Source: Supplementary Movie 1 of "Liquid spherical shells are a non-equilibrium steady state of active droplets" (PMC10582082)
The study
The authors work with a synthetic, cell-free system. A fuel, the carbodiimide DIC, converts a short peptide (the precursor) into an activated form with a half-life of about 58 s before it hydrolyses back. The activated peptide binds the polyanion polystyrene sulfonate (pSS), and together they phase separate into liquid coacervate droplets. The authors ask how droplets behave when their material is constantly made and broken down.

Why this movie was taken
It is the batch-fueling experiment, with fuel (20 mM DIC) added once and not replenished. The solution holds 22 mM precursor and pSS (5 mM in the movie description, 12 mM in the main text) in 200 mM MES buffer, pH 5.3, in a PVA-coated chamber. Sulforhodamine B (0.1 µM, shown black to orange-yellow) is the dye used to track the coacervate material. Single-panel confocal time lapse; the printed clock runs from 0 to 10 min over 61 frames, about 10 s apart. Scale bar 20 µm.

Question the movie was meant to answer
How do the number, size, shape and internal appearance of the droplets change over time after a single batch of fuel, and does this depend on droplet size?

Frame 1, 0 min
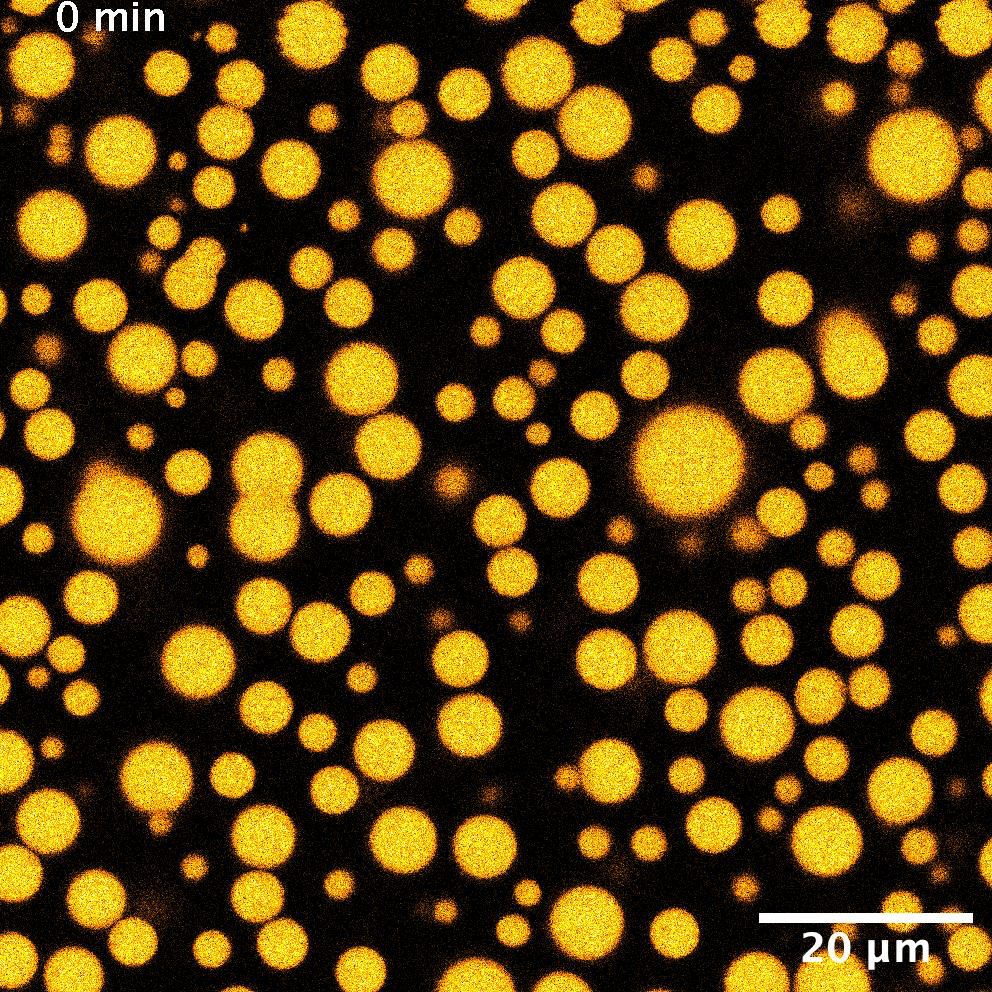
This cell-free mixture works as a chemical reaction cycle coupled to phase separation. DIC activates the precursor peptide, and in related carbodiimide systems activation removes carboxylate negative charge, so the peptide can bind polyanionic pSS and condense with it into a liquid coacervate. Hydrolysis returns the peptide to precursor with a half-life of about 58 s, so the droplets last only while activation replaces what is lost. With a single dose of fuel, supply must fall behind loss, and the experiment asks how droplets of different sizes take themselves apart.

At clock zero the system is already well into its assembled state, so activation and condensation began before this frame. Sulforhodamine B is concentrated in well over a hundred droplets, from about 1 to 10 µm across, and the solution between them is nearly dark. Their round outlines show that interfacial tension dominates, and a dumbbell-shaped pair and a few lopsided droplets look like fusions under way, which suggests a liquid that coarsens by coalescence. Dim, blurred droplets are probably cut off-centre or above the focal plane, not poorer in material. Interiors are uniform at every size, with no vacuoles, so the dye shows no internal sign of breakdown yet.

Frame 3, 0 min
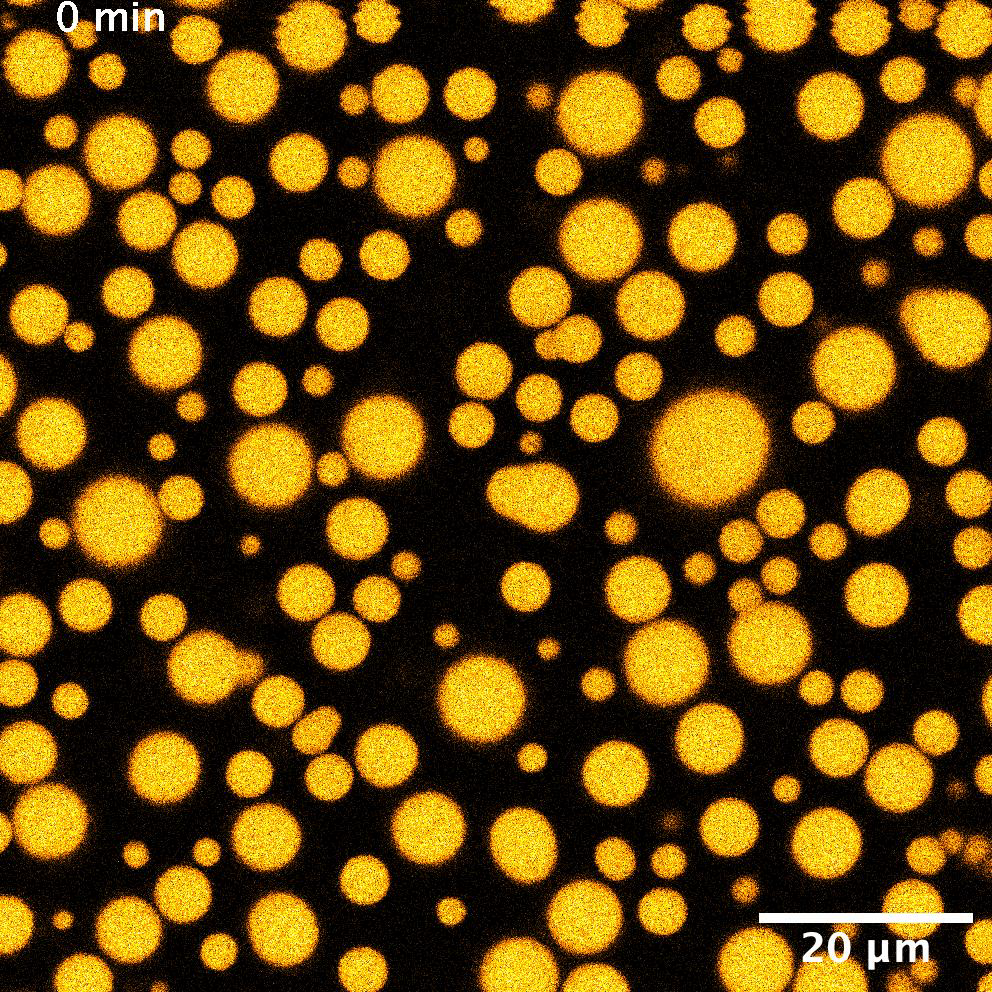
The droplets are coarsening by coalescence, and at this stage mass loss is not visible. Over roughly 20 s (the clock still reads 0), the dumbbell pair has become one round droplet, which confirms that it was a fusion in progress. A touching pair of about 5.5 and 7 µm has likewise become a droplet of about 8 µm, close to the diameter expected if their volumes simply add. Because such contacts round up within about 10-20 s, the peptide-pSS coacervate must be fluid, with interfacial tension quickly overcoming viscous resistance. New fusions have already begun, including the elongated droplet beside the largest one.

Small droplets are becoming fewer as larger ones appear. These discrete mergers explain the change better than Ostwald ripening, though some small droplets may also have drifted out of the focal plane. Probably, the fuel still present keeps activation close to or above hydrolysis, because interiors remain evenly filled with dye at every size and no vacuoles are visible.

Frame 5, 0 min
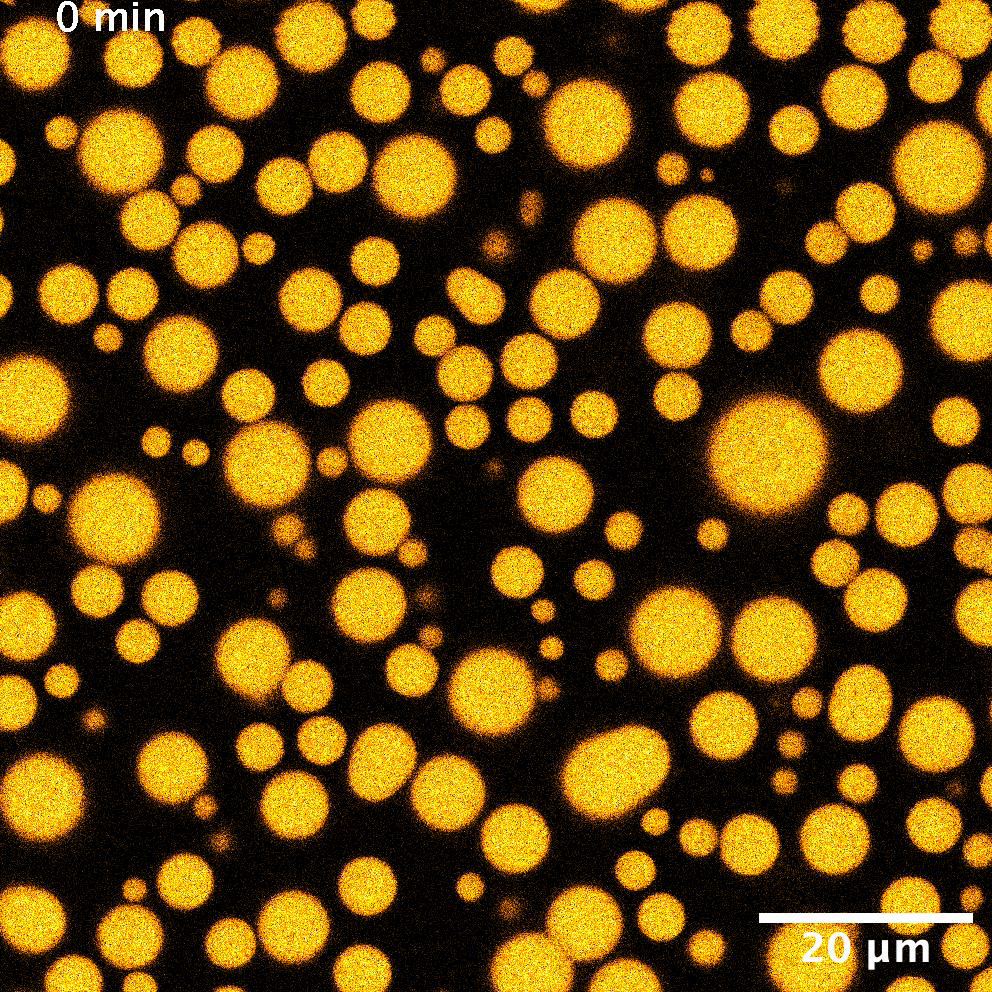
The droplets keep growing by fusion, and activation is probably still making up for hydrolysis. Two neighbours of about 6 and 8 µm met, were joined by a broad neck about 10 s later, and are now one round droplet of roughly 9 µm. That is near the volume sum, so even these larger bodies remain fluid enough to relax within about 10 s. The elongated droplet beside the largest one has also rounded up, and several new oval or lobed droplets show that other pairs have recently merged.

A droplet of about 8 µm that visibly took no part in a large merger has kept its diameter. With a 58 s half-life, about a fifth of its activated peptide should hydrolyse in 20 s. If volume followed that loss, its diameter would fall by roughly 7%, so continuing activation probably balances turnover, although slower hydrolysis inside the droplet could look similar. Dye still fills droplets of every size evenly, without vacuoles.

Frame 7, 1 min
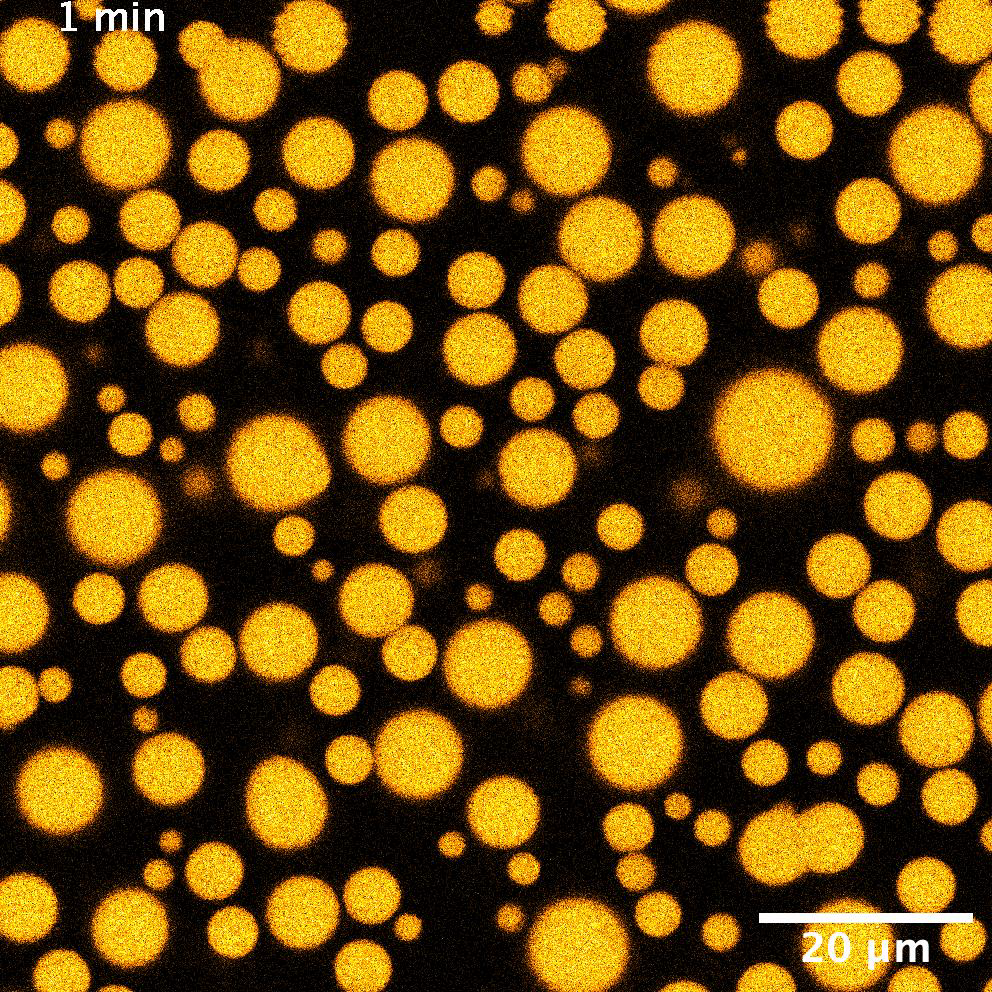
Fusion is still the main process, and each merged droplet keeps about as much material as its parents brought. Two touching neighbours of about 6.5 and 7 µm became one round droplet of about 8.4 µm within roughly 10 s. Adding their volumes predicts about 8.5 µm, whereas losing a fifth of their material in 20 s would leave about 7.9 µm. The large oval has also rounded up, and the biggest droplet stays near 11 µm.

About one half-life of the activated peptide has passed since clock zero, yet these droplets are not measurably shrinking. Leftover DIC is therefore probably still replacing what hydrolyses, although slow hydrolysis inside the coacervate remains possible.

New pairs are joining, including a dumbbell of two similar droplets and a small droplet necked onto a larger one, so the material is still fluid. Dye still fills droplets of every size evenly, with no vacuoles and no size-dependent breakdown so far.

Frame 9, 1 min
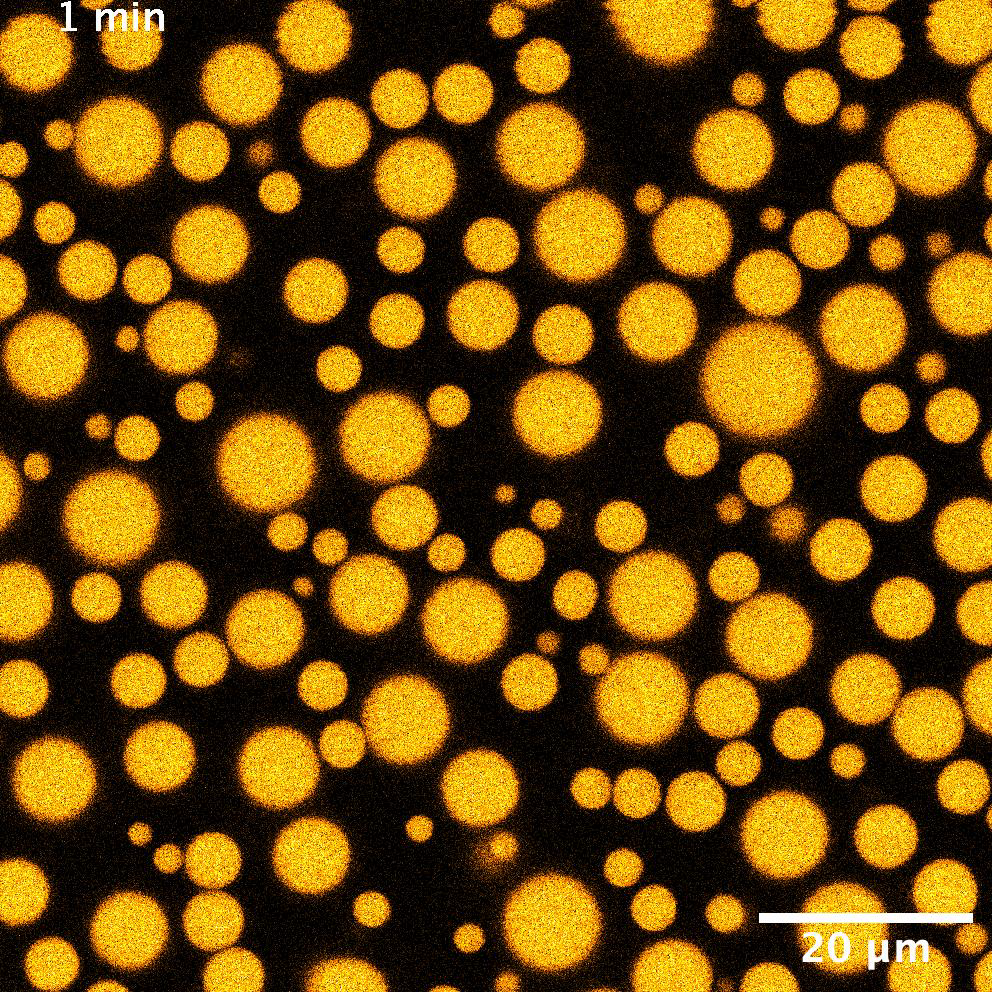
Coalescence is still reshaping the population, and loss of peptide is at most just beginning to show. Neighbours of about 8 and 6.5 µm fused into one round droplet within about 10 s. A droplet of about 7 µm then appears to have taken in two neighbours of 4-5 µm, reaching about 8 µm and leaving clear solution where they had been. The earlier dumbbells and lopsided droplets are now round, so the coacervate remains fluid.

The volume evidence is now mixed. The apparent three-way merger matches the sum of its parts, but the 8 + 6.5 µm pair gave about 8.7 µm against an expected 9.2. Several droplets with no visible fusion look roughly 2-4% narrower, close to measurement error and less than the 7% expected without replenishment. Activation may be starting to lag behind hydrolysis, but drift or changes in focal height could produce the same small difference. Droplets of every size stay evenly filled, without vacuoles.

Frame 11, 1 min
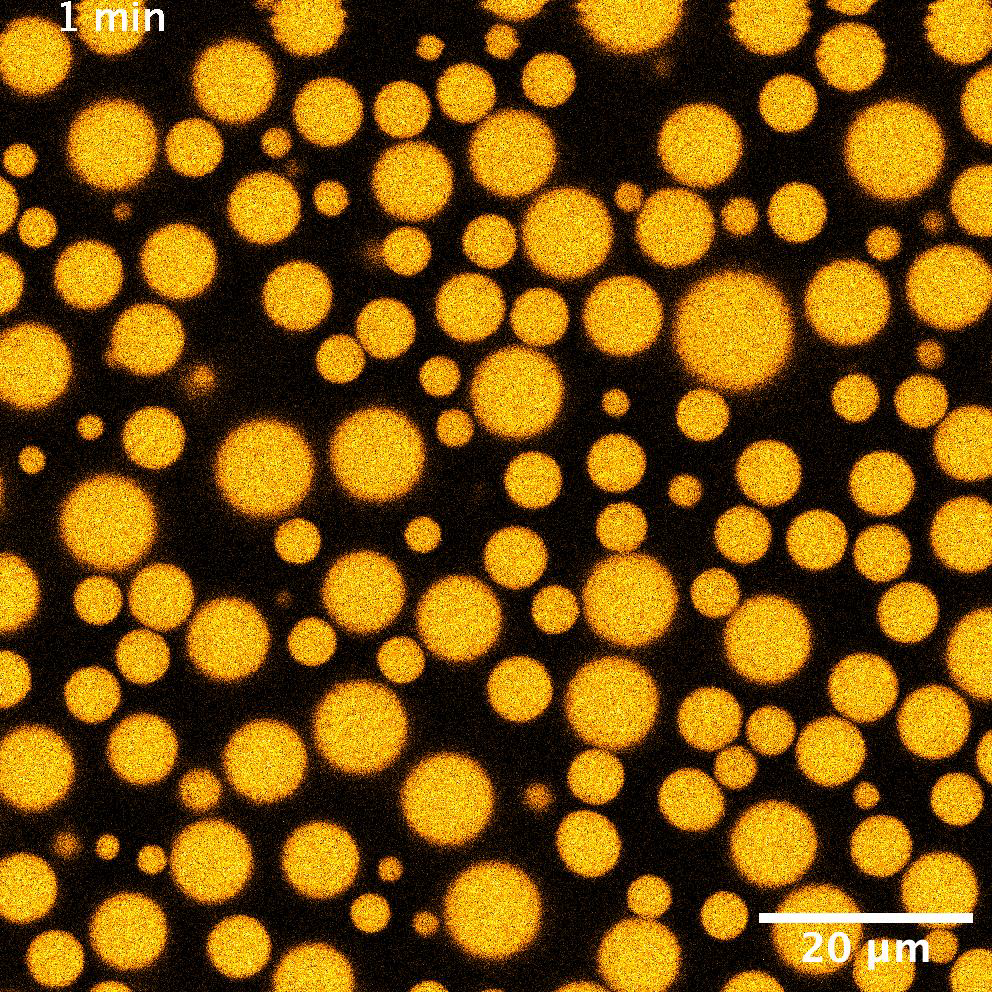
Coalescence still drives the coarsening, and activation is probably still close to balancing hydrolysis in the larger droplets. The largest droplet, about 11 µm, took in a neighbour of about 6 µm, passing through a pear-shaped intermediate that rounded up within roughly 10 s. Even the biggest coacervate is therefore fluid enough for interfacial tension to reshape it quickly.

The product measures only about 11 µm, whereas adding the volumes predicts 11.7. The missing width need not be lost peptide: its soft edge suggests that the focal plane cuts it away from its equator. An 8.2 + 4.3 µm pair gave about 8.7 µm, as expected from volume conservation, and several unmerged droplets of 8-9 µm kept their diameters to within about 2%. Unmerged droplets of about 3.5-5 µm, in contrast, typically narrowed by nearly 5%, while staying sharp-edged and evenly bright. Small droplets may therefore already be giving up a little material, by net loss or by transfer to larger ones, though off-centre cuts could contribute.

A small bulge on one droplet suggests another fusion is finishing. Interiors remain evenly filled with dye, without vacuoles at any size.

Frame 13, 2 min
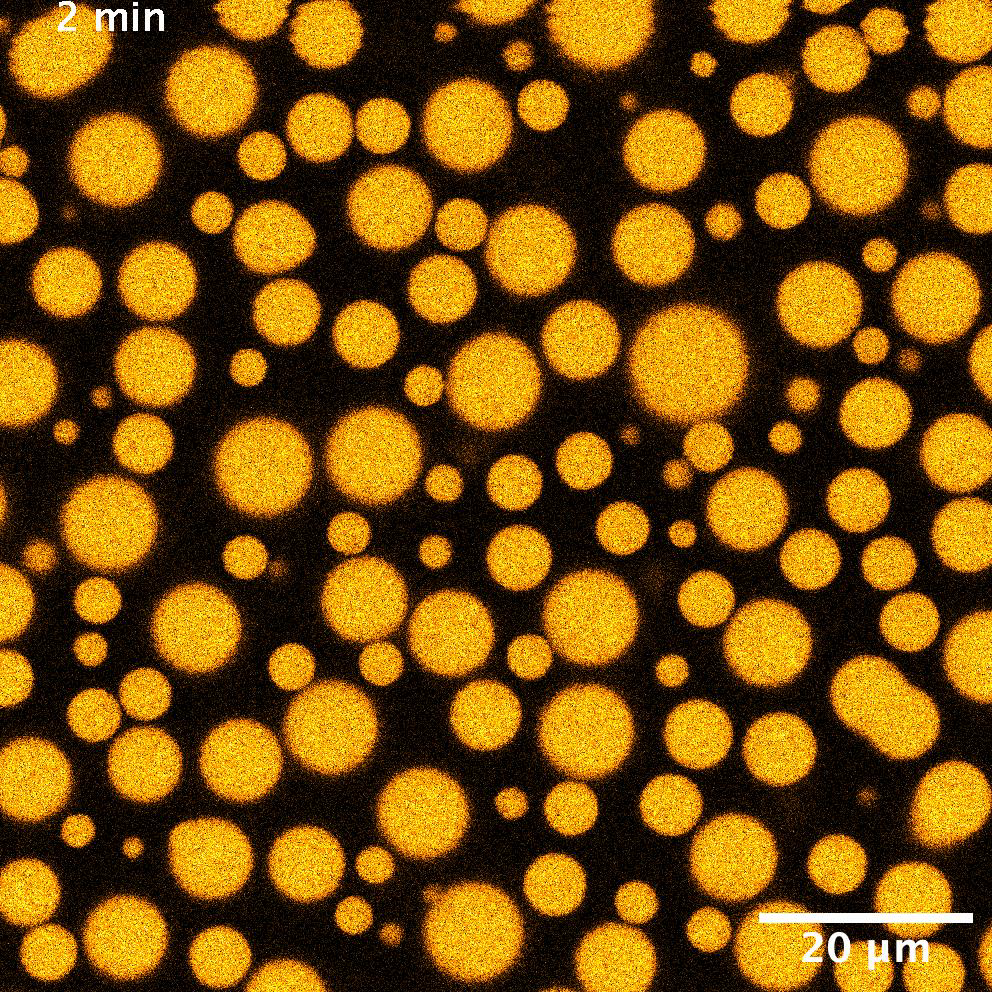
The droplets are still coarsening by coalescence, and in the larger ones activation still appears to keep pace with hydrolysis. Neighbours of about 6 and 7.7 µm were joined in an oval about 10 s later and are now one round droplet of about 8.4 µm, slightly below the volume sum of 8.8 µm. Droplets of about 6.5 and 7 µm have just joined into a peanut shape, and other oval or pear-shaped droplets are partway through rounding up. Relaxation is about as fast as before, so the coacervate has not noticeably stiffened.

Four unmerged droplets of about 9 µm kept their diameters to within about 2%, whereas those of about 3.5-6 µm typically narrowed by 3-4%. About two half-lives have now passed since clock zero, and without new activation, or protection from hydrolysis inside the coacervate, only about a quarter of the starting activated peptide would remain. Coacervate instead fills about 44% of the imaged plane, up from about 35% at clock zero. New condensation or droplets settling into the plane could explain that rise; in a related microfluidic system, large pSS coacervates sank to the bottom and fused there (PMC9400878). Remaining DIC therefore probably still sustains the droplets. No vacuoles are visible, and the faint small droplets are more likely out of focus than dissolving.

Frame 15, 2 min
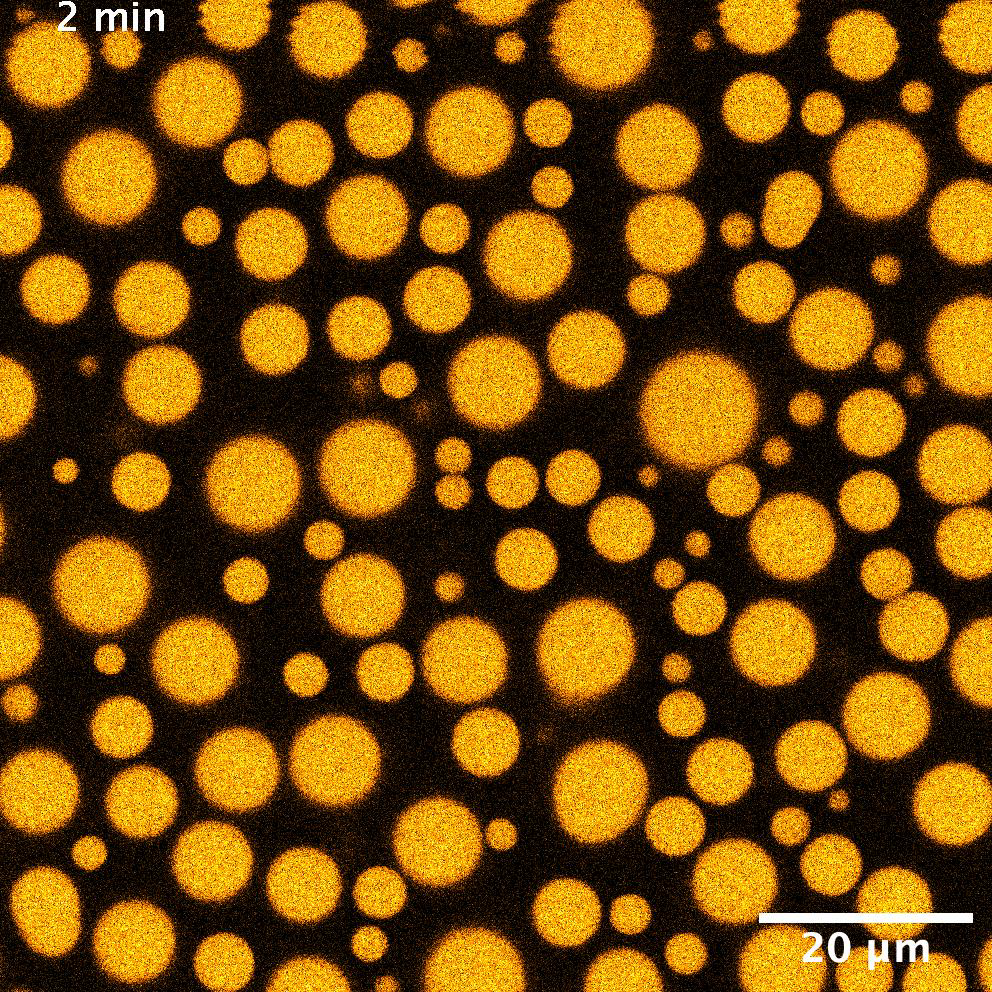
Coalescence still reshapes the population, while activation may now be falling slightly behind hydrolysis. A droplet of about 9 µm absorbed a 4 µm neighbour within about 10 s and matched the volume sum, 9.1 µm. Another took in a 5 µm neighbour and is still slightly oval, and the earlier peanut is round, so the coacervate remains fluid.

Three droplets of 4-5 µm widened by roughly a fifth within about 10 s while every visible neighbour stayed in place. They probably fused with partners above or below the focal plane, although being cut nearer their equators could look similar.

Some fusion products, including the former peanut, measure about 5% narrower than their parents predict. Unmerged droplets of 3.5-6 µm typically narrowed by 4-6%, whereas those above about 8 µm narrowed by only about 2%. The same ordering has now appeared in three successive intervals, so small droplets probably are losing a larger share of their material first, with the large ones just beginning. Dye still fills every size evenly, without vacuoles.

